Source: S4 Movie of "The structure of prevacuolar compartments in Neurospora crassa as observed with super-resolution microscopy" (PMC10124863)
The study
The author images living hyphae of the filamentous fungus Neurospora crassa to work out the structure and behaviour of prevacuolar compartments (PVCs), organelles of the hyphal tip region thought to correspond to late endosomes, using fluorescently tagged proteins.

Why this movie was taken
It is the longer, lower-resolution companion to the super-resolution images. A live, growing hypha was filmed on a spinning-disk confocal microscope (63x objective) over about 10 min; no drug treatment is mentioned. One greyscale panel, with no labels, clock or scale bar in the frames seen. The tagged protein is not stated for this movie: the paper marks PVCs either with the vacuolar ATPase subunit VMA-1 or with the GTPase RAB-7, fused to a green or red fluorescent protein. The vacuolar ATPase is found in several types of organelle, so not all signal need be PVCs. Frame interval, pixel size and the direction of the tip are not given; many frames are duplicates.

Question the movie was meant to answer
How do the labelled organelles look and behave over several minutes in a living hypha?

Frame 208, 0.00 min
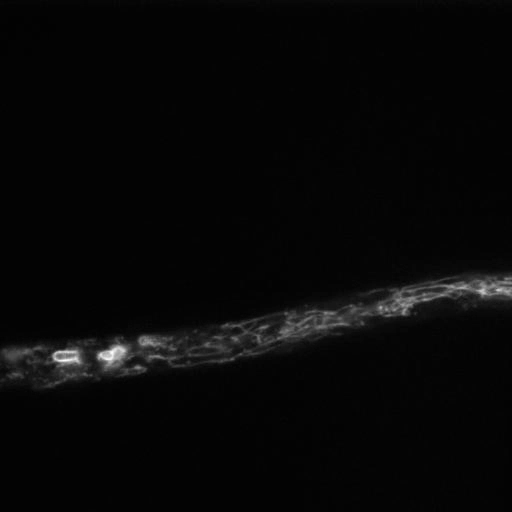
This is a stretch of living *Neurospora* hypha, a tube that grows only at its tip and keeps its endomembrane organelles in zones along its length. From other work, prevacuolar compartments lie near the tip and probably act as late endosomes, receiving cargo from endocytic and Golgi routes before it reaches the vacuole, while tubular and then rounder vacuoles occupy older cytoplasm. The vacuolar ATPase acidifies many of these organelles by pumping protons; RAB-7 guides late-endosome and vacuole fusion. Either could be the marker here, and the movie asks how labelled organelles keep their form, move and interact over minutes.

At the start, the hypha holds two forms of labelled membrane. A few large compartments carry signal at their boundary around a dimmer lumen, as expected for a membrane protein: one is a capsule aligned with the hyphal axis, and another touches a bright neighbour, though one image cannot tell docking from fusion or overlap. These are candidate PVCs, but could be vacuoles. Beyond them, fine tubules run mostly lengthwise and appear to join into a network, probably tubular vacuole. If so, the tip probably lies on the side of the large compartments, but no tip is visible.

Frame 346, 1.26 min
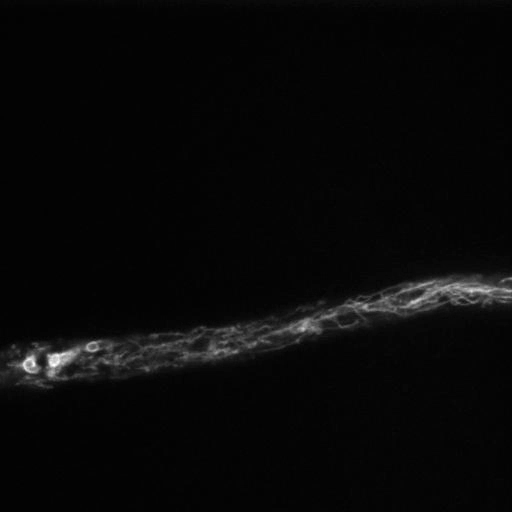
The hypha's labelled membranes flow along it together. The large compartments travel steadily, and the denser tubular network behind them drifts the same way, while the hypha's outline and bend stay in place, so this is transport within the cell. Speed rises smoothly toward the network: the leading compartment moves about 0.7 hyphal widths per minute, its followers about one, and tubules farther back about 1.5 or more. The trailing compartments therefore close on the leading one, though a dark gap remains and no fusion is visible. Bulk cytoplasmic flow toward a growing tip could carry everything; in Trichoderma hyphae, endosomes also drift tipward with the cytoplasm [PMC12069525]. A graded speed doesn't require motors pulling on particular compartments, and drag on the largest bodies is one guess for why they lag. The direction strengthens the guess that the tip lies on that side, without proving it.

The compartment membranes are also deformable: the leading capsule shortens into a tilted oval and then a rounder ring, while its neighbour elongates and ends as a ring with a bright tail. Rotation could contribute to both changes. Behind them, a diffuse patch resolves into a small ring by 0.84 min, either through reshaping or by entering focus. The tubules keep rearranging as they drift, and fine network now occupies the region the compartments left.

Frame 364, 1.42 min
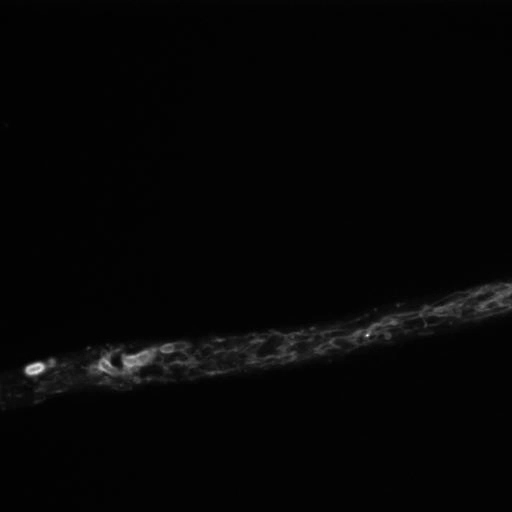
The organelles are arranged in zones along the hypha, and more of that pattern is now in view. The hypha and its bend shift together, first one way and then back, so this is the field being re-aimed, not transport. Relative to one another, the leading ring, the dark gap, the elongated neighbour and the small ring keep nearly the same spacing, so this group is roughly holding together.

Beyond it lies a bright capsule with a dim lumen and a small attached or adjacent body. It is a further compartment that was outside the view, because the earlier leading ring is still in its place at the front of the dark gap. Around the capsule the cytoplasm holds only faint, short fragments, which fits a tipward zone, but the tip is still unseen.

The leading ring's membrane now appears as a curved band along the dark gap, suggesting that it bends around a rounded unlabelled body, perhaps a nucleus, or simply around a space between compartments. Rearward, a hooked tubule changes shape within seconds, showing that the network remodels quickly, and a bright knot beside it sharpens into a punctum of unknown identity.

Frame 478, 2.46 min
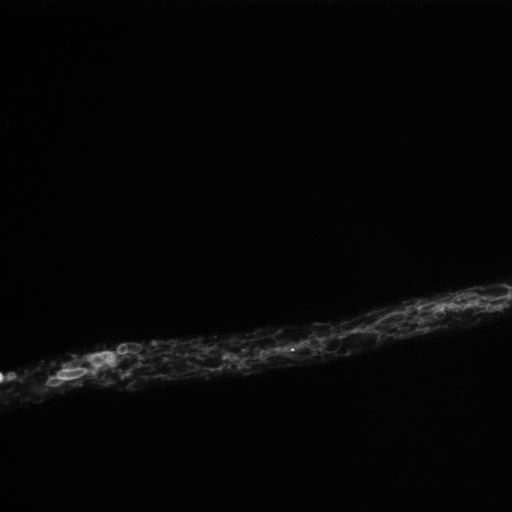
The large compartments now travel as a convoy in the same direction as before, and the tubular network behind them drifts that way too. The leading capsule and the three main bodies behind it advance by roughly equal distances, a little under one hyphal width per minute, while the hypha's outline stays put; tubules farther back move up to about twice as fast. Shared motion of compartments and network fits bulk cytoplasmic flow better than independent motor hauling or tethering among the compartments alone. The lag of the large bodies may reflect drag, but that is a guess. The leader is almost out of view by 2.46 min.

Within the convoy, one compartment remodels strongly. The membrane beside the dark gap resolves into a ring with a trailing tail, which reaches toward the next compartment by 1.94 min. By 2.11 min the tail has apparently been drawn into a smooth capsule, which then becomes a long oval. Tail retraction or rotation through the focal plane could explain this. A smaller compartment becomes clear at its front and stays distinct, so contact here does not lead to visible fusion.

The dark gap closes as the membranes rearrange, which favours a transient space between compartments over a nucleus. The tubules continue to rearrange as they drift.

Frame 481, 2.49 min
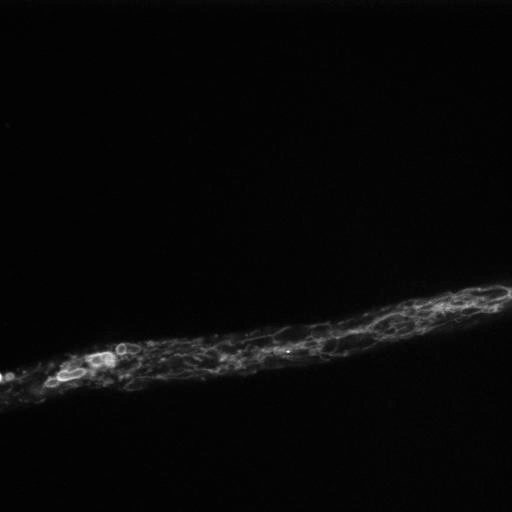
The convoy keeps creeping in the same direction, but over these roughly two seconds the advance is very small and nearly equal for all its members, consistent with the shared flow or tethering proposed earlier.

The clearer news is how the compartments are arranged. At the rear of the convoy, what looked like an oval with a small ring overlapping its front end now reads as a bright, round compartment pressed against a dimmer, longer one. Their boundary remains visible, so these are probably two docked organelles, though an internal vesicle or a constriction within one organelle could look similar. The whole scene is sharper, so a slight focus shift may account for much of this, and for the faint loop now visible near the lower cell edge.

The leading oval bends slightly, which fits a flexible membrane, and the smaller body at its front stays separate. Among the tubules, the bright punctum advances farther than the convoy, hinting at independent movement, but one step is too little to identify its transport.

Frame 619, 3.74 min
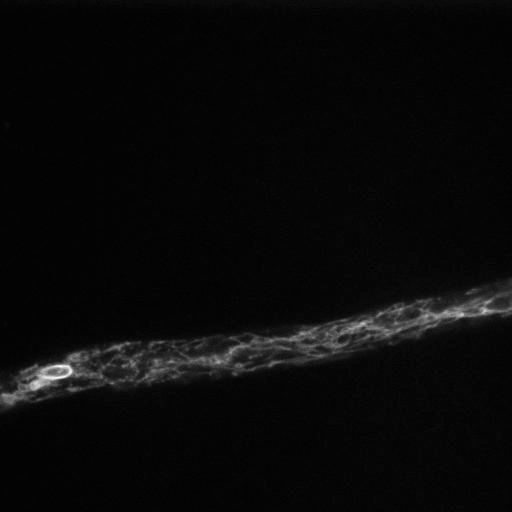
The two organelles docked at the convoy's rear rearrange but give no clear sign of fusion. The boundary between them fades as they become one elongated profile by 2.70 min. From 2.73 min a small, dimmer rimmed body sits against the trailing end and stays beside the smooth capsule until about 3.5 min. That is what a docked partner rolling partly beneath its neighbour would look like. From about 3.0 min a faint bar also crosses the capsule's lumen; it could be a retained partition, an internal body, or membrane lying above or below. Fusion, which RAB-7 and tethering complexes drive in other fungi, remains possible because the capsule spans about the length of the former pair, but the rimmed body would then have to be a third organelle. A pair of small rings just behind also stays distinct until it blurs near 3.6 min.

The convoy keeps moving the same way but loses its even spacing: the capsule advances farther than the bodies ahead and presses alongside them. The long oval there becomes a chain of smaller profiles by 2.91 min, then a brighter, poorly resolved patch, so fission, tilting and focus change all remain possible.

The bright punctum travels along in uneven steps before fading, averaging the pace of the tubules around it, which drift faster than the capsule. Network with rounded meshes now extends right behind the capsule. Shared flow therefore still fits, with local motors or drag probably adding the differences.

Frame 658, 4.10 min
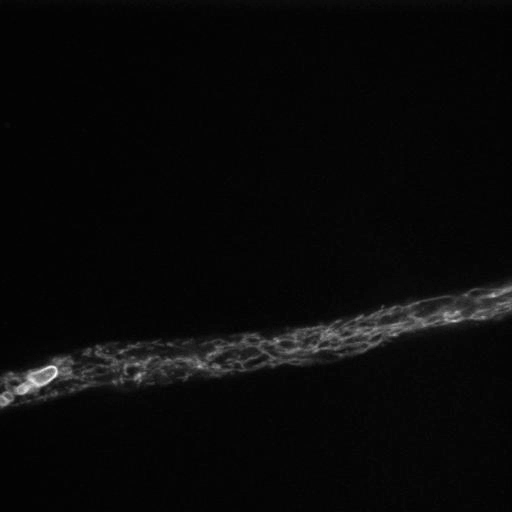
The convoy stays together as a chain of separate organelles. Small rings emerge from the poorly resolved patch ahead of the capsule by 4.03 min, with one bright body between them and the capsule. This favours focus or overlap as the reason the patch looked merged, though it doesn't show whether the earlier long oval had divided.

The capsule creeps steadily in the same direction, and its nearest neighbour covers almost the same distance. The capsule also swings from nearly lengthwise to tilted, becomes broader with a blunt front, and lines up end to end with that neighbour. Contact at the blunt front may be deforming it, and the pair is probably docked or tethered, but no opening between them is visible.

Behind the convoy, the network both drifts and remodels. Its tubules move the same way as the capsule and somewhat faster, while the rounded mesh closest to the capsule loses its outline within seconds and a bright spot on the tubules creeps forward. Flow shared by compartments and network, with local membrane rearrangement on top, fits best.

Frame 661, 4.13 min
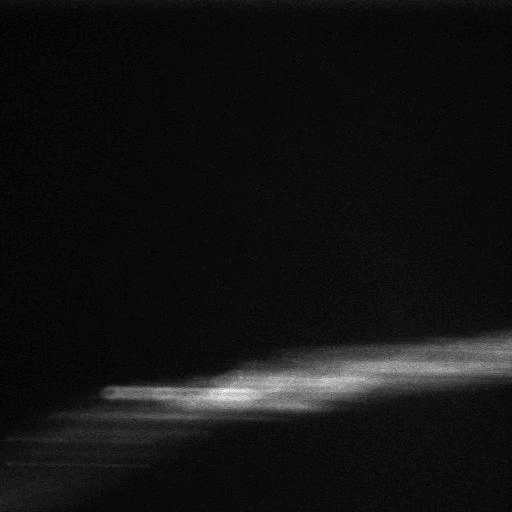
The organelles give no sign of a biological change here: the field is being re-aimed during the exposure, so the tubules and compartments smear into parallel streaks that cut across the slanting hyphal axis. Cytoplasmic flow would follow the cell and leave its outline in place, whereas here the whole hypha is displaced. The apparent loss of the network is therefore not fragmentation or fusion, and the long bright bar is probably a smeared convoy compartment rather than a new tubule.

The view seems to be moving toward the presumed tip, bringing in cytoplasm beyond the convoy. That stretch carries only dim signal and a few thin streaks, probably small labelled bodies. This tentatively supports a tipward zone with sparse labelled membrane, although late entry into the exposure or poor focus could also dim it, and no tip can be identified.

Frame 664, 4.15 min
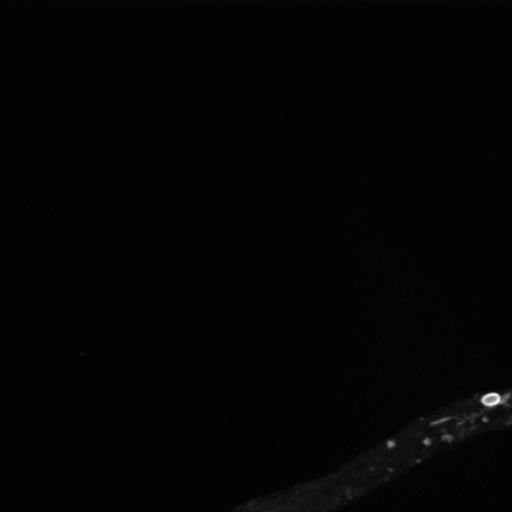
The hypha's zonation now shows clearly, because the view has settled on cytoplasm farther along, on the presumed tip side. One oval compartment, its membrane strongly labelled around a dimmer lumen, sits where this stretch begins. It may be the convoy's earlier leader, but the jump breaks the tracking. Beyond it lie a short straight tubule and a handful of separate small bodies, then cytoplasm with only tiny faint puncta. The labelled membrane therefore thins from network to large compartments to scattered small ones, and the dimness noted in the smeared frame was at least partly real.

This gradient fits small endosomal compartments forming or arriving ahead of the larger PVC candidates, which could grow by fusion, though no such step is seen. The weak haze filling the hypha could be soluble marker, since RAB-7 and VMA-1 can both occur off membranes, or out-of-focus signal. The hypha runs out of view, so the tip remains unseen.

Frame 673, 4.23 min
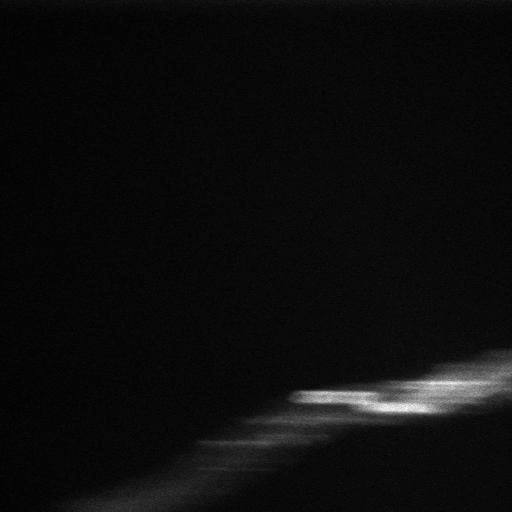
The organelles hold their arrangement through 4.20 min: the oval compartment, the short tubule and the scattered small bodies keep almost the same spacing and form. Most of their small advance at 4.20 min is shared by the hypha's outline and a speck outside the cell, so it comes mainly from the field starting to move. Any residual tipward creep is slight and nearly equal for all, which fits gentle shared flow but is too small to establish it. The small bodies do not visibly fuse with the oval or with one another.

At 4.23 min the view is being re-aimed back toward older cytoplasm, smearing everything into streaks, so the long bars are not new tubules. The foremost, with brighter edges, is probably the oval's labelled membrane drawn out. A second strong streak lies just behind it, with dense signal farther back. This supports large compartments following the oval closely, but the blur hides whether any touch or whether this is the same convoy.

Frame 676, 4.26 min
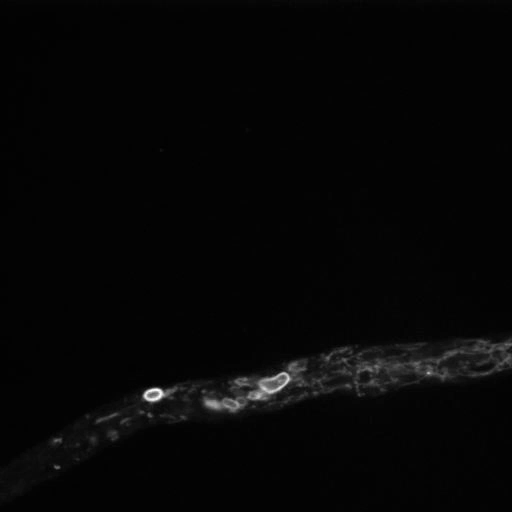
The hypha's whole gradient now fits in one view: tubular network in the older cytoplasm, then a cluster of large compartments, then a single strongly labelled oval, then small scattered bodies and faint cytoplasm. The oval, the short tubule and the small bodies keep much the same arrangement as before the re-aiming, so this is one continuous organelle series, and the cluster is very probably the convoy followed earlier.

The oval is not closely followed, as the smear suggested: a stretch with only fine fragments separates it from the next large compartments, though a faint body touches its rear. In the cluster, the capsule has become bean-shaped and still abuts a bright neighbour, while small rings ahead remain distinct. This fits flexible, possibly docked membranes without visible fusion.

Within the network, tubules skirt a rounded dark space. An unlabelled organelle such as a nucleus could exclude them, but a chance gap in the mesh would look similar.

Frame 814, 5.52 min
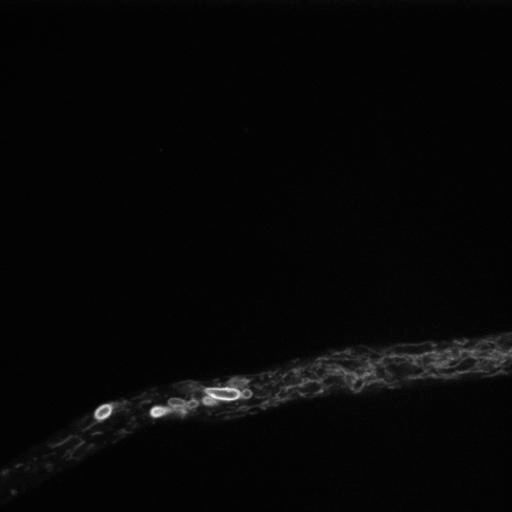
The whole organelle series now flows along the hypha, in the same direction as before. The isolated oval, the capsule and the bright body at the cluster's front advance steadily and together, at nearly one hyphal width per minute, while the hypha's outline and specks outside the cell stay put. The network just behind keeps the same pace, so tubules fill the region the capsule leaves; farther back one stretch is slower and the next is faster, so the flow isn't uniform. Because the oval keeps its gap from the cluster with only fine fragments between them, bulk flow gains support over direct tethering, though shared tracks remain possible. In other work, cytoplasm streams toward growing Neurospora tips [PMC2694278]. If that applies here, the zones probably hold their distance from an advancing tip.

The capsule changes from a bean to a straight rod, then to a tapered form, as it swings into line with the hypha. A small ring becomes clear at its rear by 4.89 min and stays beside it, while a neighbour remains against its front. Both look docked without visible fusion. The cluster's front body resolves from a blur into a bright, rimmed compartment at 5.52 min, probably by entering focus.

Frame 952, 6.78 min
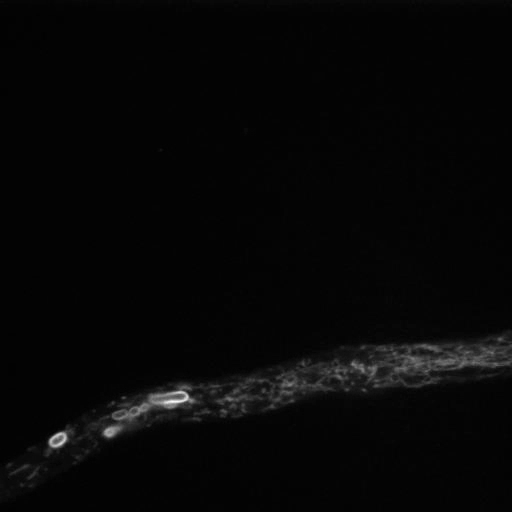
Bulk flow toward the presumed tip gains its best support yet, because small and large organelles travel together. The isolated oval, the capsule, the cluster's front body and even the pair of fine tubules ahead of the oval advance steadily by nearly equal distances around the hypha's bend, while its outline stays put. The chain of small rings gains slightly on the front body and draws alongside it, so local drag or motors probably still add small differences.

The small ring docked at the capsule's rear disappears by 6.15 min, leaving a brief blurred point there. It may have fused, but the capsule's front half dims at the same time, so tilting out of focus is at least as likely. The rings ahead stay distinct.

Behind the capsule, the mesh increasingly appears as short fragments and puncta. Tubules may be breaking up or leaving focus; either way, the continuous network I described filling in behind the capsule isn't stable.

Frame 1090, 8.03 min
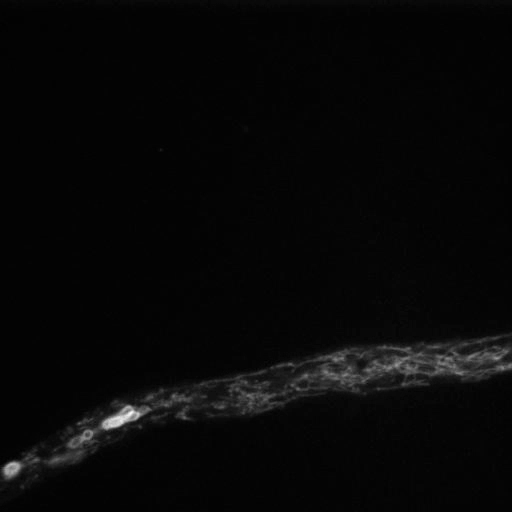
The organelle series keeps flowing toward the presumed tip at a steady pace. The isolated oval, the paired rings and the capsule cover nearly equal distances while the hypha's outline stays put, which fits the bulk flow proposed earlier. The two rings remain distinct despite prolonged contact, so docking alone isn't enough to make them visibly fuse.

The capsule is where most remodelling appears. A second profile emerges along its flank by 7.40 min, and by 8.03 min the smooth rod has become a bright body with small rounded compartments at its rear. They could be docked neighbours rotating into view, or buds or constrictions from the capsule itself. Docked neighbours would weaken my suggestion that the rear ring had fused, but I can't match the ring to them. The oval's lumen and the cluster's front body blur, probably through tilt or focus.

Behind them, long, continuous tubules replace many of the fragments, some running along the cell edge. The earlier breakup was therefore reversible, or partly a focus effect.

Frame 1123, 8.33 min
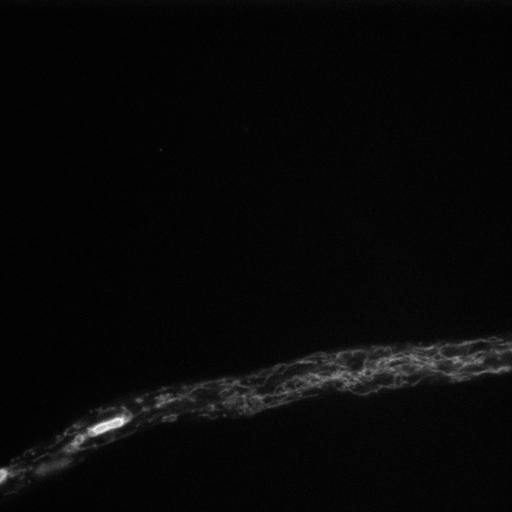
The capsule reverts to a single smooth rod in about 12 seconds. Its rear flank loop first blends into a two-lobed body with a waist at 8.13 min. The waist is nearly gone by 8.23 min, and by 8.33 min one continuous labelled membrane surrounds a narrow, dim lumen. Fusion of docked neighbours followed by rounding of the joined membrane would fit, but so would relaxation of a temporary constriction or rotation of a bent capsule, since no opening is seen. Nothing separates, so the constriction noted earlier did not lead to visible fission. A faint body still rests at the rear.

The series keeps flowing toward the presumed tip, and the isolated oval is leaving view. The small ring lags while the capsule advances about twice as far and closes most of the gap, so drag or motors still modify shared flow. The ring's partner fades into fragments, probably by leaving focus. A thin tubule becomes visible along the capsule's flank, reaching toward the ring, but whether it connects them is unclear.

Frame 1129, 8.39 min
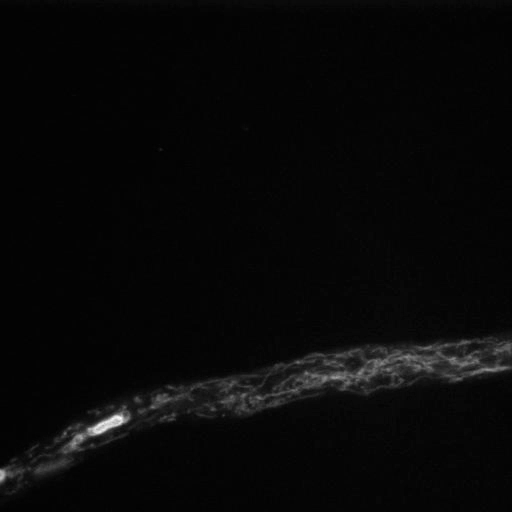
The organelle series holds its arrangement over these roughly four seconds. The network, capsule and small bodies all blur together at 8.35 min and return in place, so this is a brief loss of focus, not membrane breaking down. The capsule and the isolated oval at the edge of view barely advance, too little to tell whether the flow has slowed.

The capsule is still one continuous labelled membrane around a narrow lumen, now with slightly wavy sides, so the single-rod form has persisted after refocusing. The faint body at its rear now reads more like a small loop, which favours a docked neighbour, though a bud would look similar. The ring ahead shows less of its lumen, probably because of focus.

In the older cytoplasm, individual tubules change course while the main strands and a rounded dark space remain. Local remodelling would fit, but a slightly different focal plane could also select different tubules.

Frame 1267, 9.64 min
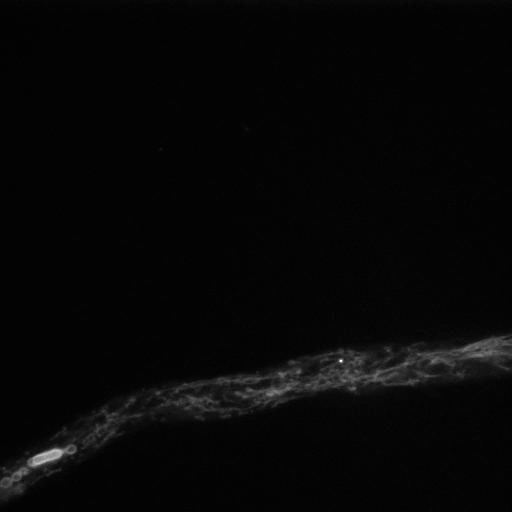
The organelle series keeps flowing toward the presumed tip. The capsule advances at a nearly steady pace, about a quarter faster than in the earlier minutes, while the hypha's outline stays put, so the near-standstill at 8.39 min did not mark a lasting slowdown. The isolated oval has left view.

The faint loop at the capsule's rear resolves into a ring with its own lumen by 8.60 min and travels with it to 9.64 min. Stable docking fits best, although a fine neck between them can't be excluded. Ahead, a ring beside the capsule pulls away through 9.44 min, so that contact was looser; by 9.64 min several small rings form a chain there, still distinct. The capsule briefly looks waisted around 9.02 min, then straightens into a smooth rod without dividing.

Behind them, the network drifts the same way but about a third slower than the capsule, which may stretch it thin: a sparse region in it drifts forward and is bridged by tubules by 9.64 min, probably through flow plus remodelling. A punctum brightens farther back and barely moves; its identity is unknown.

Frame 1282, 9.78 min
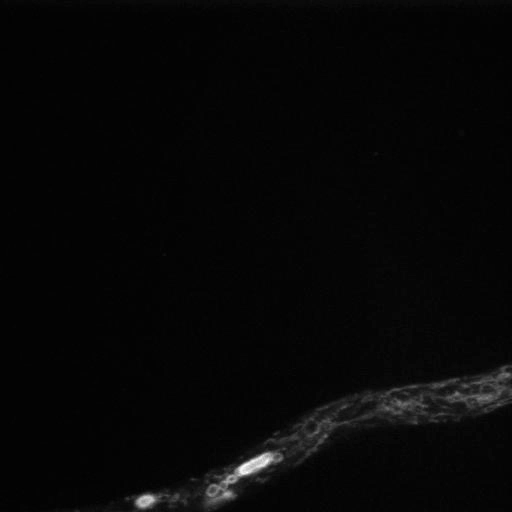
The organelle series keeps flowing toward the presumed tip while the field is re-aimed that way. Measured against specks outside the cell, the capsule, its rear ring and the largest ring ahead each advance slightly, by nearly equal distances, in about eight seconds. This again fits shared flow. The smearing in between is the re-aiming, not membrane breakdown.

A bright, rounded compartment with a dimmer lumen is back in view beyond the ring chain, separated from it by fine fragments and small bodies. It is very probably the isolated oval, which would mean that the spaced order of compartments has persisted; its rounder outline could be tilt or reshaping.

The three small rings stay distinct and chained to the capsule's front. The rear ring also remains, but lies closer against the capsule and shows less lumen, so tighter docking or a tilt is likelier than fusion. Behind them, tubules now outline a rounded dark space, either remodelled mesh or an unlabelled organelle.

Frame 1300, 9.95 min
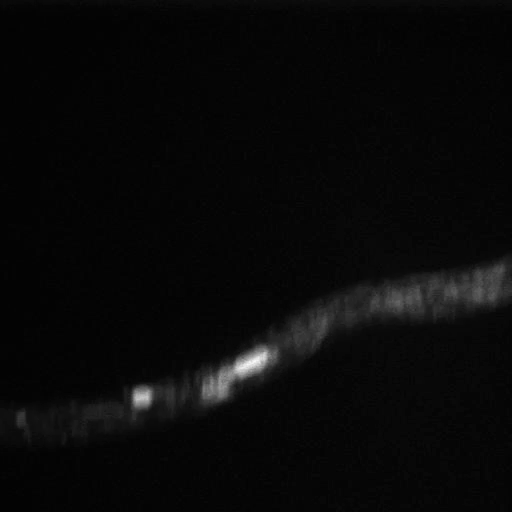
The organelle series keeps its order and spacing while the field is re-aimed across the hypha. The isolated oval, the cluster and the capsule stay about as far apart as before, but the displacement of the whole cell hides any small flow toward the presumed tip. The network's change into striped haze, and the ring chain's into one patch, are smearing rather than membrane breakdown or fusion.

Before the blur, the rear ring shows its lumen again at 9.81 min, still against the capsule. This supports a separate, docked compartment and makes tighter docking a less likely reason for its fainter lumen a few seconds earlier. The rounded dark space in the network loses its clear outline by 9.84 min, which favours a passing mesh over a stable organelle, although focus could contribute.

Beyond the oval, a long stretch of dim cytoplasm returns to view with one faint body far ahead. It again fits a zone sparse in labelled membrane near the tip, but the hypha still runs out of view.

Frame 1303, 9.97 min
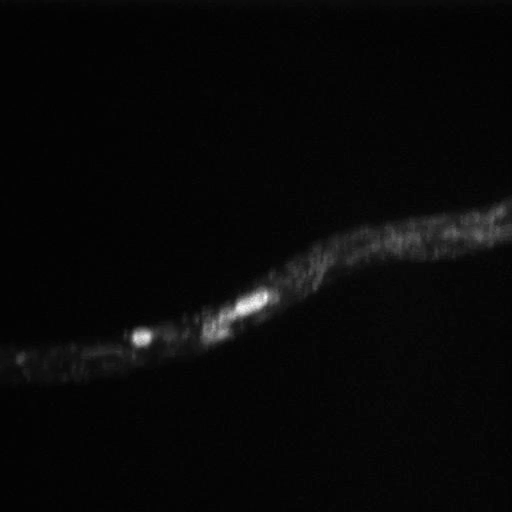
The organelle series shows no biological change in this roughly one second. The oval, ring cluster, capsule and a faint body far ahead shift together with the hypha's outline and keep their spacing, so the field is still being re-aimed across the cell, and any flow toward the presumed tip is too small to see.

As the smearing eases, the isolated oval's squared outline becomes round, and the network's stripes give way to fine grain, which confirms that neither had been remodelled. The dimmer body at the capsule's rear still abuts it, continuing the case for stable docking. The ring cluster and the capsule's lumen remain unresolved, so this frame cannot show whether the rings are still separate.

Ahead of the oval, a faint line runs lengthwise. Because the smear runs across the hypha, this is probably a real tubule, perhaps one of the fine pair seen earlier, so the sparse tipward zone probably holds some tubular membrane as well as small bodies.

